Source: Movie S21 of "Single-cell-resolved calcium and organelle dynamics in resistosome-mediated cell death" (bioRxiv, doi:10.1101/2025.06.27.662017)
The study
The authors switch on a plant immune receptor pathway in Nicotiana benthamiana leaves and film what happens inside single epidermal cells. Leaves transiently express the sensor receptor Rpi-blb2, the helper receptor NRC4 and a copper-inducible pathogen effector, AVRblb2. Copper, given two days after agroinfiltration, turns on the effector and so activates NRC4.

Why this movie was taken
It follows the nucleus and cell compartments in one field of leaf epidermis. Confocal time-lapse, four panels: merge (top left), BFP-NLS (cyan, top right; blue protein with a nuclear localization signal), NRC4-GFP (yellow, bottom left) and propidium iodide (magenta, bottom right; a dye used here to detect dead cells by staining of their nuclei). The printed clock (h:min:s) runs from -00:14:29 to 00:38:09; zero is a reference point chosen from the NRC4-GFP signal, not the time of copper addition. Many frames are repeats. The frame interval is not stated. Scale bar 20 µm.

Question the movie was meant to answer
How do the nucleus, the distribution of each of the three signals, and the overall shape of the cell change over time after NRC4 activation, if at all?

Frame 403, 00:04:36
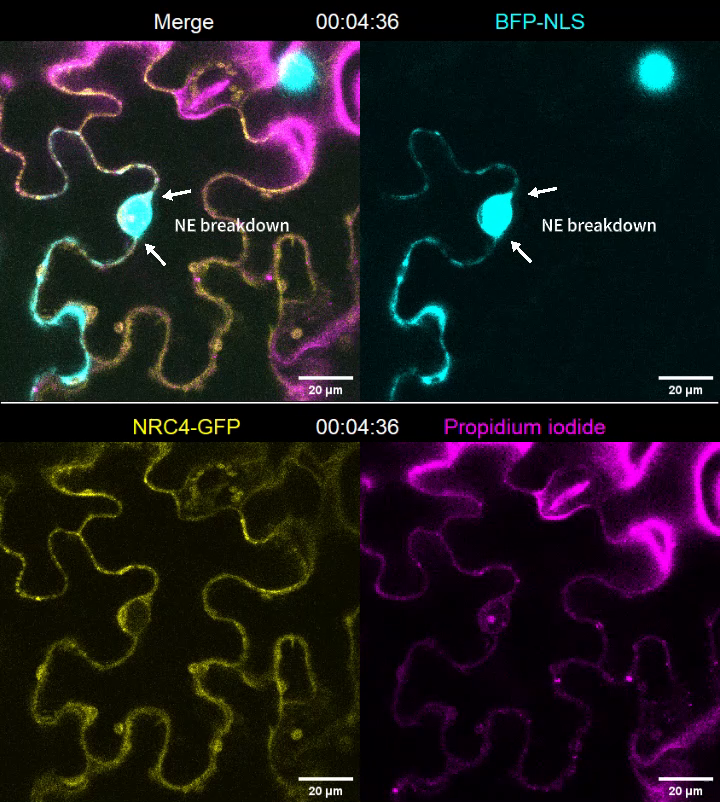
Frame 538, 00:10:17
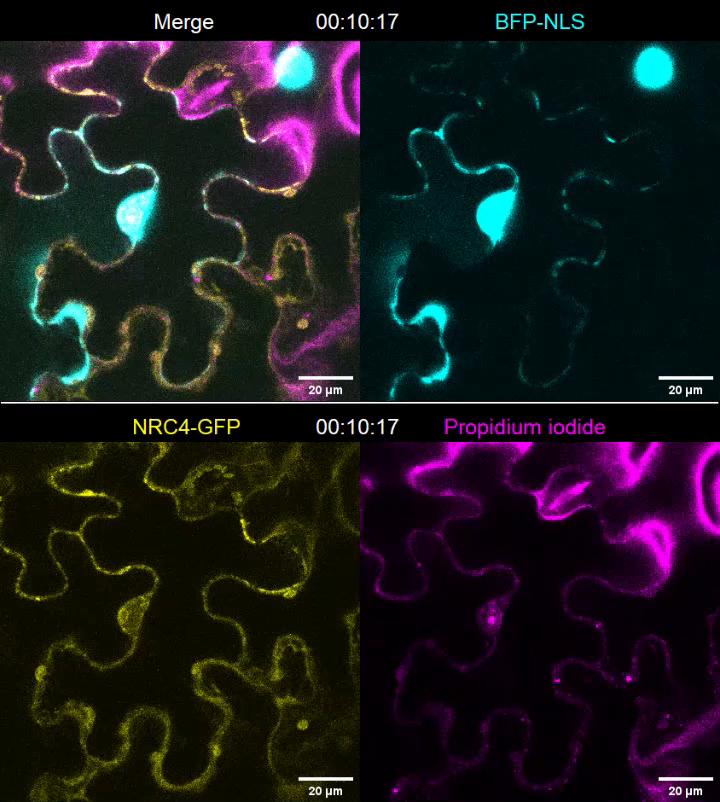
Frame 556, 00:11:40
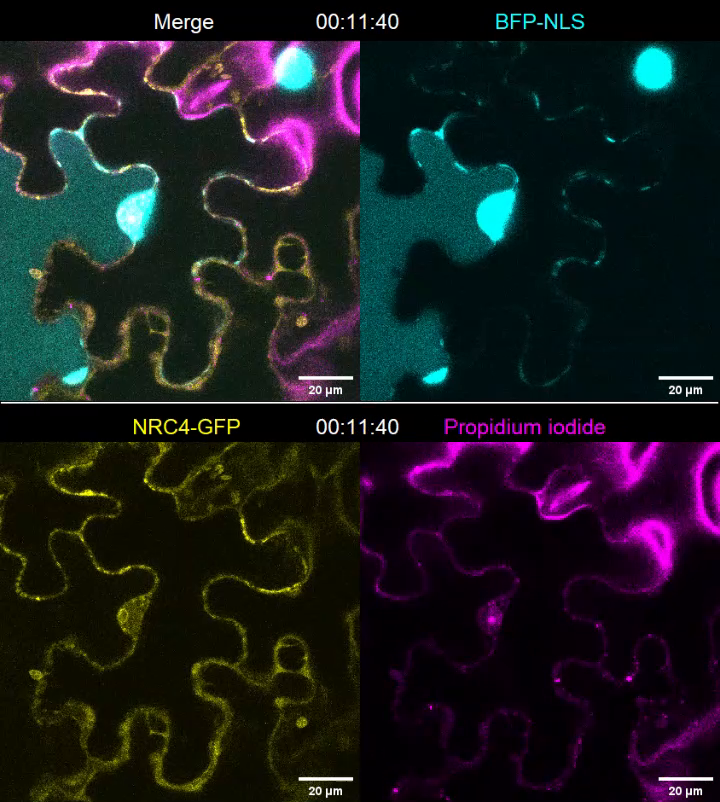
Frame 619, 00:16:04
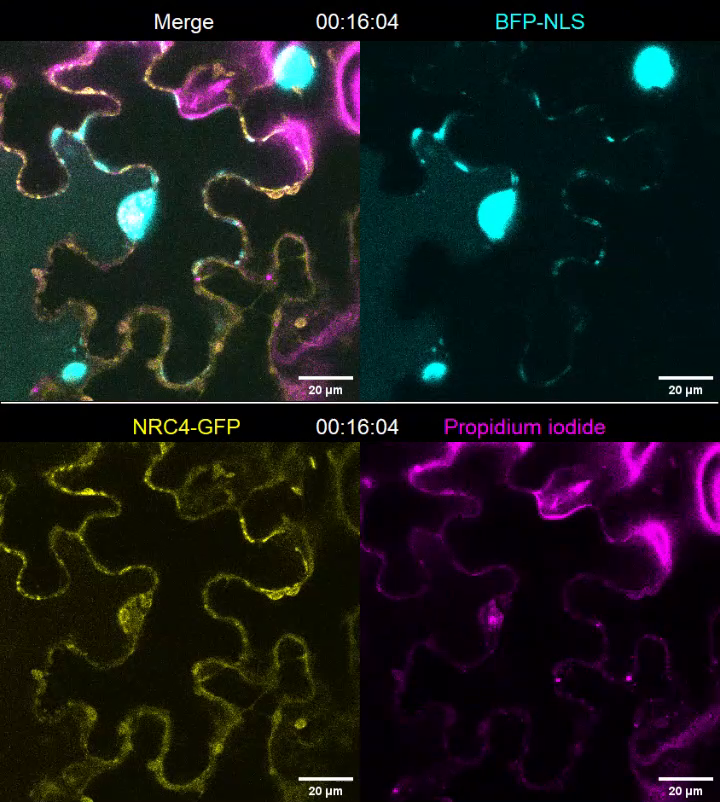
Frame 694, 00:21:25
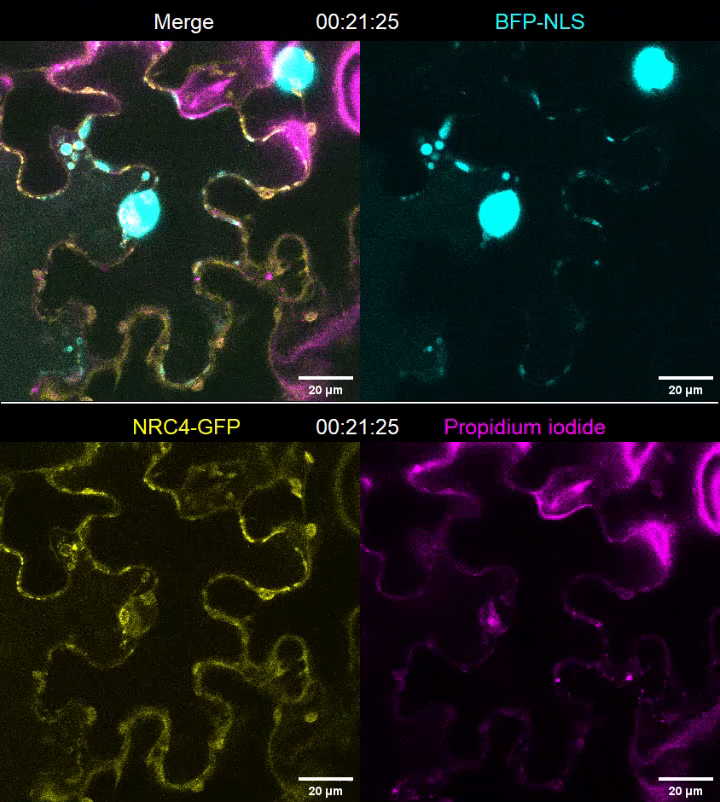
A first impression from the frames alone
BFP-NLS in the central cell's peripheral cytoplasm rises, then wanes for over 10 min while the nuclear area stays full: possible partial resealing and re-import. Seen: after the labelled envelope breakdown the marker lines this cell's far borders (about 5:30 to 8 min). It then thins to a few beads by 16-20 min, while the nuclear area stays bright and the vacuole dark. A permanently open envelope should let the periphery keep filling toward equilibrium. Established: in animal cells, NLS reporters leak at nuclear rupture and are re-imported after repair. Inference: this plant nucleus may have leaked transiently, then partly resealed or kept importing. Alternatives are bleaching or breakdown of cytosolic BFP, retraction of cytoplasm from the optical plane, or pinching-off of the cytoplasm that links the nucleus to the periphery. Saturation of the nuclear signal hides any recovery.

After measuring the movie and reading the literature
Leaked nuclear protein gets trapped, not re-imported
In one filmed dying plant cell, a blue nuclear protein leaks into the thin outer cytoplasm and partly fades there, and the evidence fits cytoplasm breaking into beads beside a nucleus that stays open better than a nucleus that reseals and takes the protein back.

When NRC4 kills an epidermal cell, its nucleus shrinks and leaks a blue nuclear protein. The first reader saw that protein line one cell's far borders, then wane while the nucleus stayed bright, and suggested partial resealing with re-import. The decisive test, unsaturated nuclear signal with membrane markers, cannot be run: nuclear blue is clipped throughout.

The rise is real: border signal climbs from 6 to 77 (thousand grey levels) between 3-4 and 8-9 min. The wane is modest, 20-35% by 21 min depending on background, and uneven: the lobe nearest the nucleus falls while the lowest still rises. A film becomes beads. Early on, 6 of 16 beads dim and 5 brighten; late on, 11 of 16 are steady, three in one lobe fade and one vanishes between saved frames. Redistribution and local loss fit this better than one common sink, although early dimming near the nucleus would also fit return to it.

NRC4-GFP offers an unclipped barrier test. Excluded at first, it enters from 3-4 min, equals the rim by 9 min and stays near it to 18.5 min; in Movie S20 it also enters and stays until the burst. That is 2 of 2 cells without return to exclusion, though in the first the ratio drops to 0.70 just before the burst. The bright 'nuclear area' includes cytoplasm around the nucleus and empties as a whole at 21:32-22:04. I infer an open nucleus in a pocket held by the tonoplast. Closure without import is not excluded.

The vacuole was not wholly dark. It stepped up by 3.2 levels at 15.9 min, against 0.94 or less in 12 control blocks, in the shape of this cell. I infer a small tonoplast leak about 5.5 min before the labelled breakdown. Its source is out of view and it matches no bead loss. In S20 a comparable precursor came only half a minute before the burst, so this stands on one cell of two.

The source plots the same rise and fall for S20 and names local tonoplast breakdown (Fig. S13C); it also shows gradual tonoplast loss (Fig. S11D) and envelope dispersal (Fig. 7C; S22). Animal nuclei can recover such reporters; I found no sign of it here.

Conclusion: observation partly right, re-import not supported. What remains new is detail in one cell: beading and an early faint vacuole step. Mechanism is untested.

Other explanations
1. Resealing and re-import (first reader): about 5-7%. For: early dimming of right1 beads; late GFP fall to 0.70. Against: GFP exclusion not restored at 9-18 min; clipped BFP around the nucleus not cleared; the lowest lobe and 5 of 16 beads rise while others fall; marker not re-formed in S22 (1 cell). Closure after GFP had equilibrated, without import, is not excluded.

2. Bleaching or degradation of cytosolic BFP: under 10% as main cause. For: slow dimming of three beads in one lobe. Against: other beads under the same illumination are steady or rising.

3. Focus or cytoplasm leaving the plane: about 15% as a contributor; main rival for the one lost bead and possible for the three fading in the same lobe. Against: NRC4-GFP in the lobes is roughly level from 8.2 to 17.6 min (27.1 -> 25.8, 26.0 -> 29.2, 36.0 -> 33.5, 37.5 -> 35.8), although GFP tests focus, not film thickness.

4. Vacuole step as glow from the left cell or as compression noise: under 5%. Left vacuole 40-43 through the step; 12 control blocks step by 0.94 or less at that time, though three of them by +0.82 to +0.94, so a small shared component is possible.

5. Local tonoplast leak as the cause of the peripheral fall: this is the source's reading for S20. In S21 it fits the vacuole step but the border total does not drop clearly at that step, so it explains only part.

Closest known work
Nearest: the source preprint 10.1101/2025.06.27.662017 (opened), Fig. S13C: same rise and fall with a bright nucleus, assigned to local tonoplast breakdown, one cell; Fig. S11D already shows gradual tonoplast loss. Left as new: in one S21 cell, the bead-by-bead behaviour, GFP entry as a test of the barrier, and a faint vacuole step about 5.5 min before the labelled breakdown.

PMC4962089 (opened, passages): lamin-deficient animal cells; NLS reporter leaks and recovers (fast group half-time 13 +/- 6 min). Same reporter logic; here recovery cannot be measured and no sign of it was found.

PMC3466136 (opened, passages): lace plant developmental death; tonoplast rupture, then nuclear shrinkage and collapse about 20 min later. Order differs.

PMC5947621 (opened, passages): tonoplast rupture in ER-stress death; no nuclear leakage in the passages read.

PMC13618999, PMC11467418: not opened, titles and abstracts only.

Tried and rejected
Nuclear BFP directly: clipped. Clipped area as a stand-in for content: follows shape and focus, and the neighbour's nucleus swings from about 570 to 1080 pixels. Linking bead loss to the vacuole pulse: order and place do not match. Source of the 15.6-min step: not found in the field. Nucleus belonging to the left cell: its burst fills only the central vacuole, so rejected; the left cell's earlier leak and 10:17 fill are a separate event. My first statement that most beads hold steady throughout: true only late (11 of 16 from 17.5 to 21 min), not from 7.5 to 14.5 min. My first statement that control cells are flat: replaced by the block test.

